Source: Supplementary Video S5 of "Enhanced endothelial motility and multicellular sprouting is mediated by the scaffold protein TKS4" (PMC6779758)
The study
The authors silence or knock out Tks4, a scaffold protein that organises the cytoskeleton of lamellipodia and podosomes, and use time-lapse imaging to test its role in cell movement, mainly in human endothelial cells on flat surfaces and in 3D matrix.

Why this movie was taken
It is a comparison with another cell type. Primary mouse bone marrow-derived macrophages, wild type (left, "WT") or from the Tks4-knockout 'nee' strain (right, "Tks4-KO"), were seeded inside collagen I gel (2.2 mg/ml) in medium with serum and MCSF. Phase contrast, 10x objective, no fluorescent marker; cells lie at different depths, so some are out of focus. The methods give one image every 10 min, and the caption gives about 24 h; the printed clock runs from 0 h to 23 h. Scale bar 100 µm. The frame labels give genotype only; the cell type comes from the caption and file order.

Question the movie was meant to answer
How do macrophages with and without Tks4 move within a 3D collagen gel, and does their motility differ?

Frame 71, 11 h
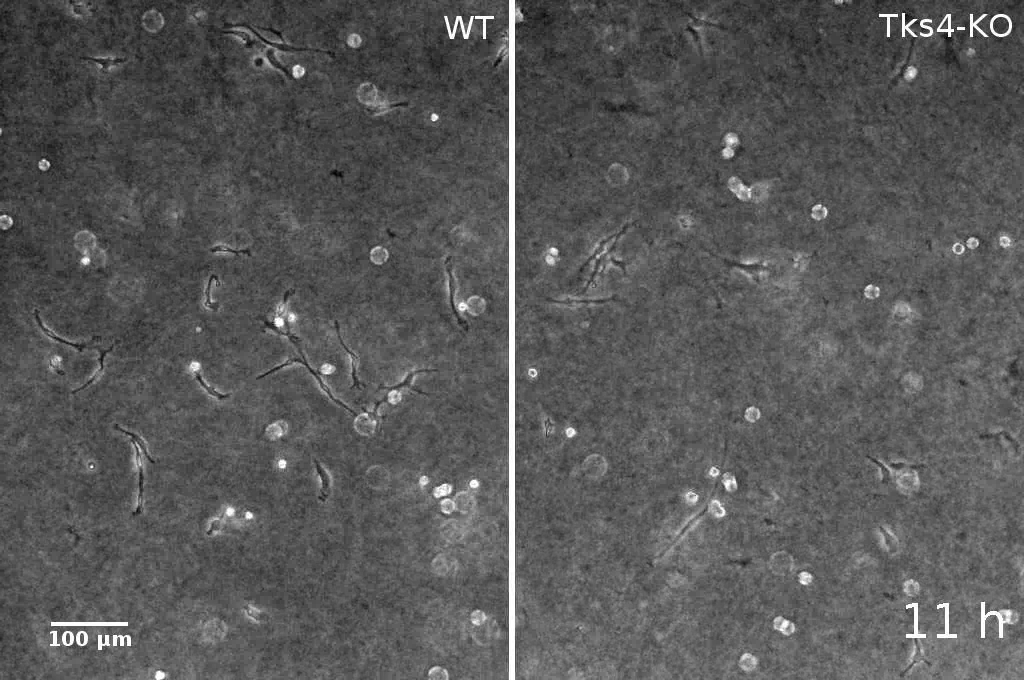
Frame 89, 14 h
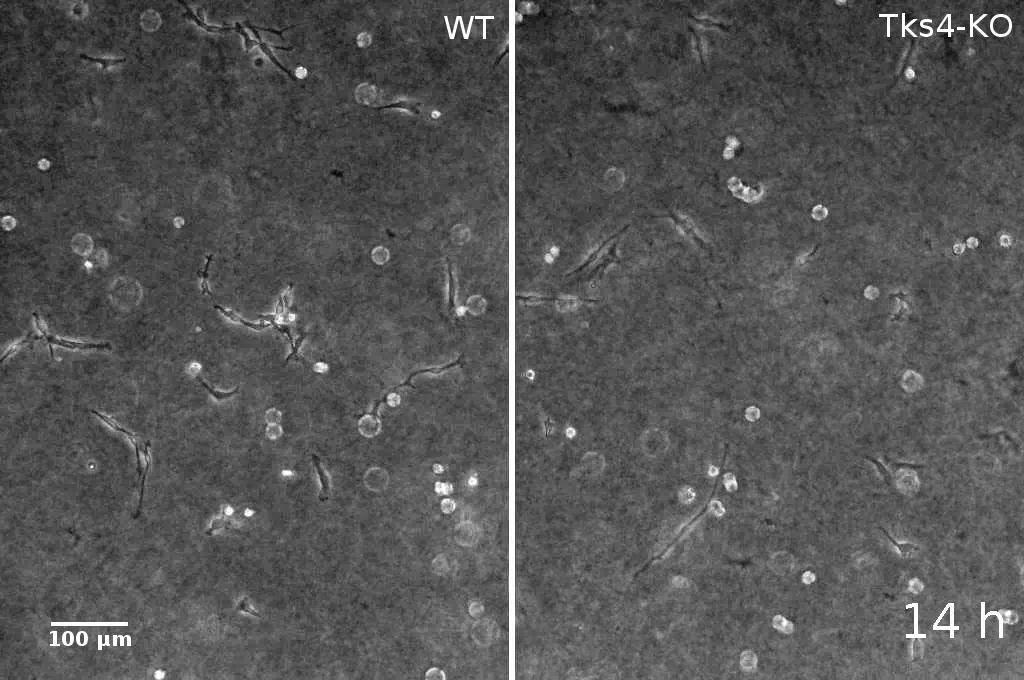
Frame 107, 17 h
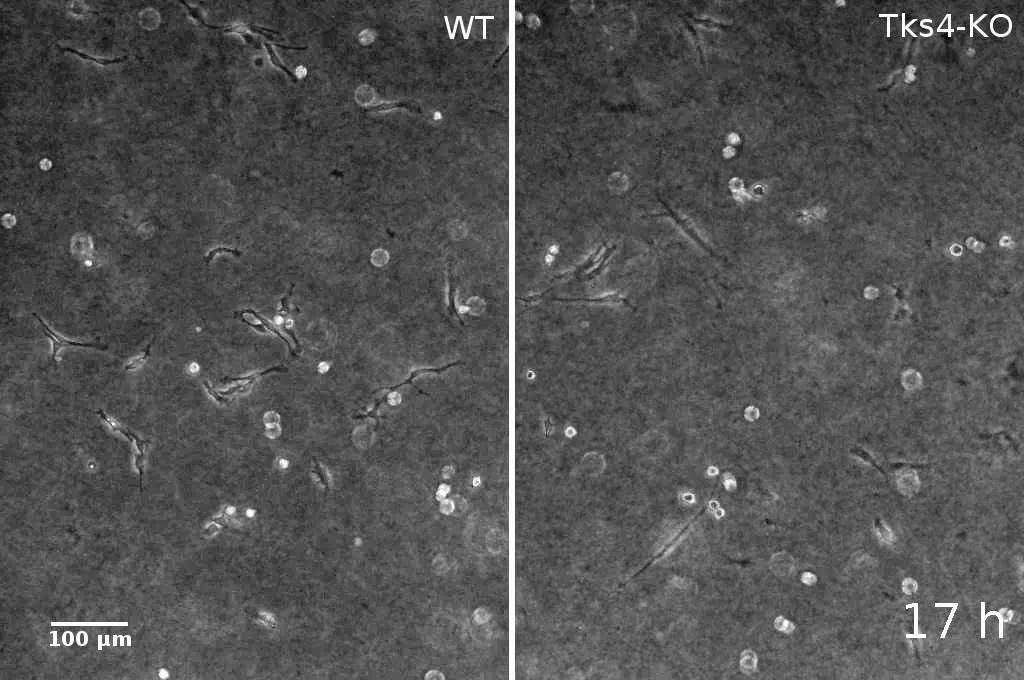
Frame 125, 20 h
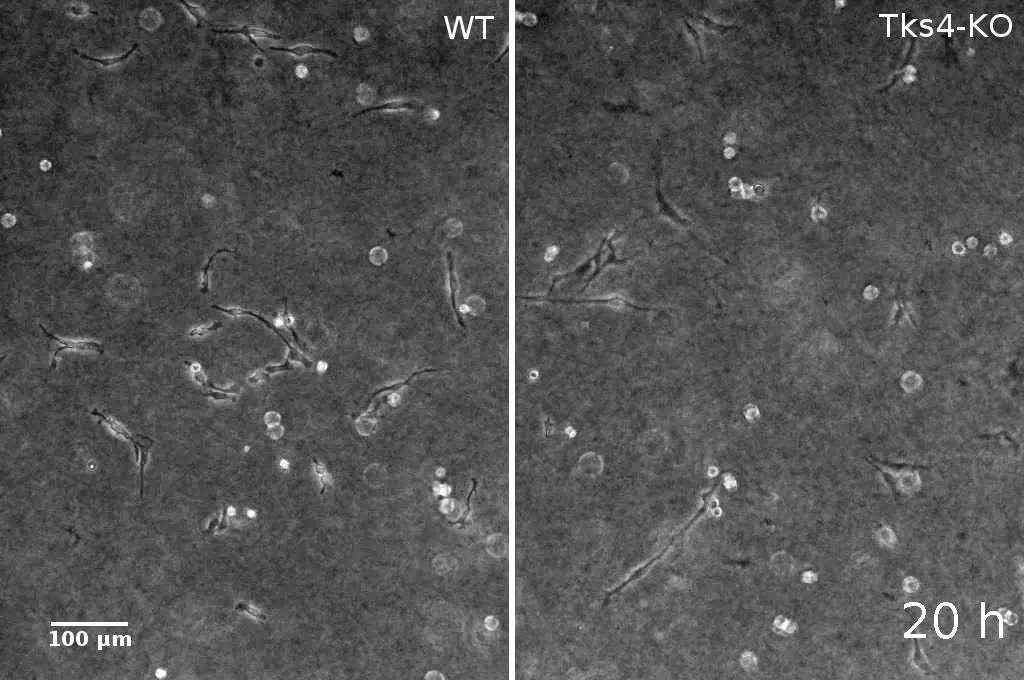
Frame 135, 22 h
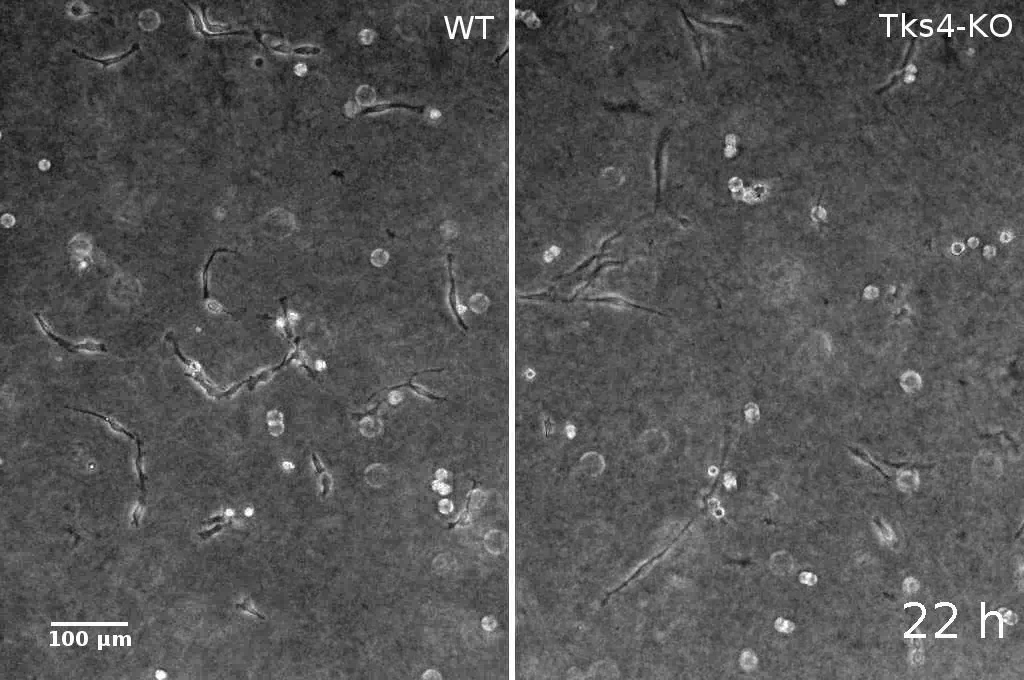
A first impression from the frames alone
Different macrophage outlines repeatedly occupy the same V-shaped path. Elongated outlines lie along nearly the same bent line at about 10 h (frame 66), 15-16 h (95, 99), 19 h (120) and 21-23 h (128-145). The bend falls in almost the same place each time, although the cells separate and leave gaps in between. Random probing in an isotropic mesh should not keep recreating one curve. Inference: the cells follow a collagen bundle, a channel opened earlier, or a deposited cue, so the gel may keep a memory of earlier passage. The notes treat these links as contacts and do not identify the conserved geometry here.

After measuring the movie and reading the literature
Macrophages keep reusing narrow paths in collagen gel
Over a day inside a collagen gel, at least two macrophages shared and re-entered the same narrow bent line, and outlines in one normal and one Tks4-lacking field often fell back on earlier routes; whether the cells made these routes or found them is untested.

What cannot be decided comes first: collagen was not imaged, and the one test for routes forming during the movie gave no support. Field-wide reuse is the same or higher when time is reversed (WT 0.774 forward, 0.788 reversed; KO 0.753, 0.808), and its ratio to chance falls rather than grows. 'Memory of earlier passage' is therefore inference, about 50%.

What is seen is firm. Wild-type macrophages keep returning to one bent line. The panel does not drift and debris stays put. Dark outlines gather within a few pixels of the line and are scarce 10 px to either side. The same curve laid elsewhere, turned or mirrored, never reaches the observed coverage in 2,000 trials: 33% against a mean of 2.4% and a maximum of 28%, though the curve was drawn from this movie.

The right limb was in use from frames 22-53. The left limb was first entered at 48-49 by a cell from the other side; the two met at about 57; near 134 the route grew past the round cell. At least two cells use it: two outlines lie on it together in frames 66, 82, 96, 107 and 120. The left limb emptied and was re-entered twice, at 52-54 and 116-118, after gaps of only 10-30 min. One cell stayed there for long (about 83-106), and the line itself shifted by about 4 px.

The V is not special. Places empty for about an hour and then entered had been occupied earlier in 77% of WT pixels (457 outlines) and 75% of KO pixels (211), against 39% and 25% after a 15 px shift. The contrast is smaller against a 6 px shift (63%, 56%) and fades by five hours empty (34% and 32%, against 21% and 13%). These are outlines, not cells; some are one cell coming back. Equal reuse gives no support to a Tks4-dependent tunnel, with one field each. Fibroblasts in gel look similar, endothelial cells on a flat layer weaker, in poorly matched fields.

The paper plots speed and displacement only; its macrophage curves flatten, as shuttling would give. The nearest known case is footprint-guided revisiting on flat patterns; path making by macrophages and self-made fibre guidance are also known. What remains new is modest: shared route reuse by at least two macrophages in 3D, not found in a limited search.

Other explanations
1) Pre-existing collagen bundle or gel flaw: about 40% as the origin; explains fixed geometry and the time symmetry. No line is seen before first entry, but 10x phase contrast may not show fibrils, so that is neutral. Not separable here.
2) Same cell extending and retracting on anchored tips: contributes to the field-wide figures by an unknown amount; about 15% as the main cause there. As the full account of the V it is refuted by two outlines at once.
3) Cells drawn by each other or by fixed round cells at the ends: about 10%; would favour straight links, whereas the bend recurs with no visible object at it. Not tested.
4) Tethers or retraction fibres left behind: a possible form of footprint; none resolved.
5) Drift, repeated frames, threshold or selection artefact: below 3%; debris fixed, and the whole-field test does not use the drawn path.
6) Tks4-dependent tunnelling: not supported; reuse 0.77 WT and 0.75 KO, 1 field each, so equality across animals is not shown.
Percentages overlap where causes can act together.

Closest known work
Nearest: PMC8257581 (opened): MDCK cells on 1D/2D patterns leave footprints, reverse at the edge of the visited area and extend it by overshoot; conditioned surfaces affect later cells. Same: revisiting, stepwise extension. Differs: epithelial cells on 2D patterns, with a conditioning test that is missing here.
PMC4594015 (opened): macrophages in low-porosity matrix migrate elongated, and proteolysis, ingestion and compaction let them create paths. Same: cell type, path making. Differs: no repeated use by several cells in the passages read.
PMC8956187 (opened): single HT-1080 cells in 2 mg/ml collagen align fibres and guide their own persistence, without obvious tunnels. Differs: tumour cells, persistence rather than reuse.
Abstract only: PMC6478854, macrophages migrate to moving force sources in collagen, fibre alignment not required; PMC8963880, macrophage networks in 3D; PMC10980809, existing microtracks.
Left as new: a description of at least 2 primary macrophages sharing and re-entering one route in 3D collagen, with reuse in a WT and a Tks4-KO field.

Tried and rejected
Drift and fixed-object checks excluded stage motion. Strict kymograph threshold missed visible occupancy at the bend; relaxed in a check, still 6 of 145 frames. Time reversal for paths being made during the movie: no asymmetry. Growth of the reuse/null ratio with time: it falls. Visible line before first passage: none beyond static texture, uninformative. First reuse run gave no output and a check failed on a missing module. A check's null excludes recently occupied places, so a check is preferred. The S4 measurement did not finish in a check. Single-cell tracking through the central knot was not attempted; outlines merge there.

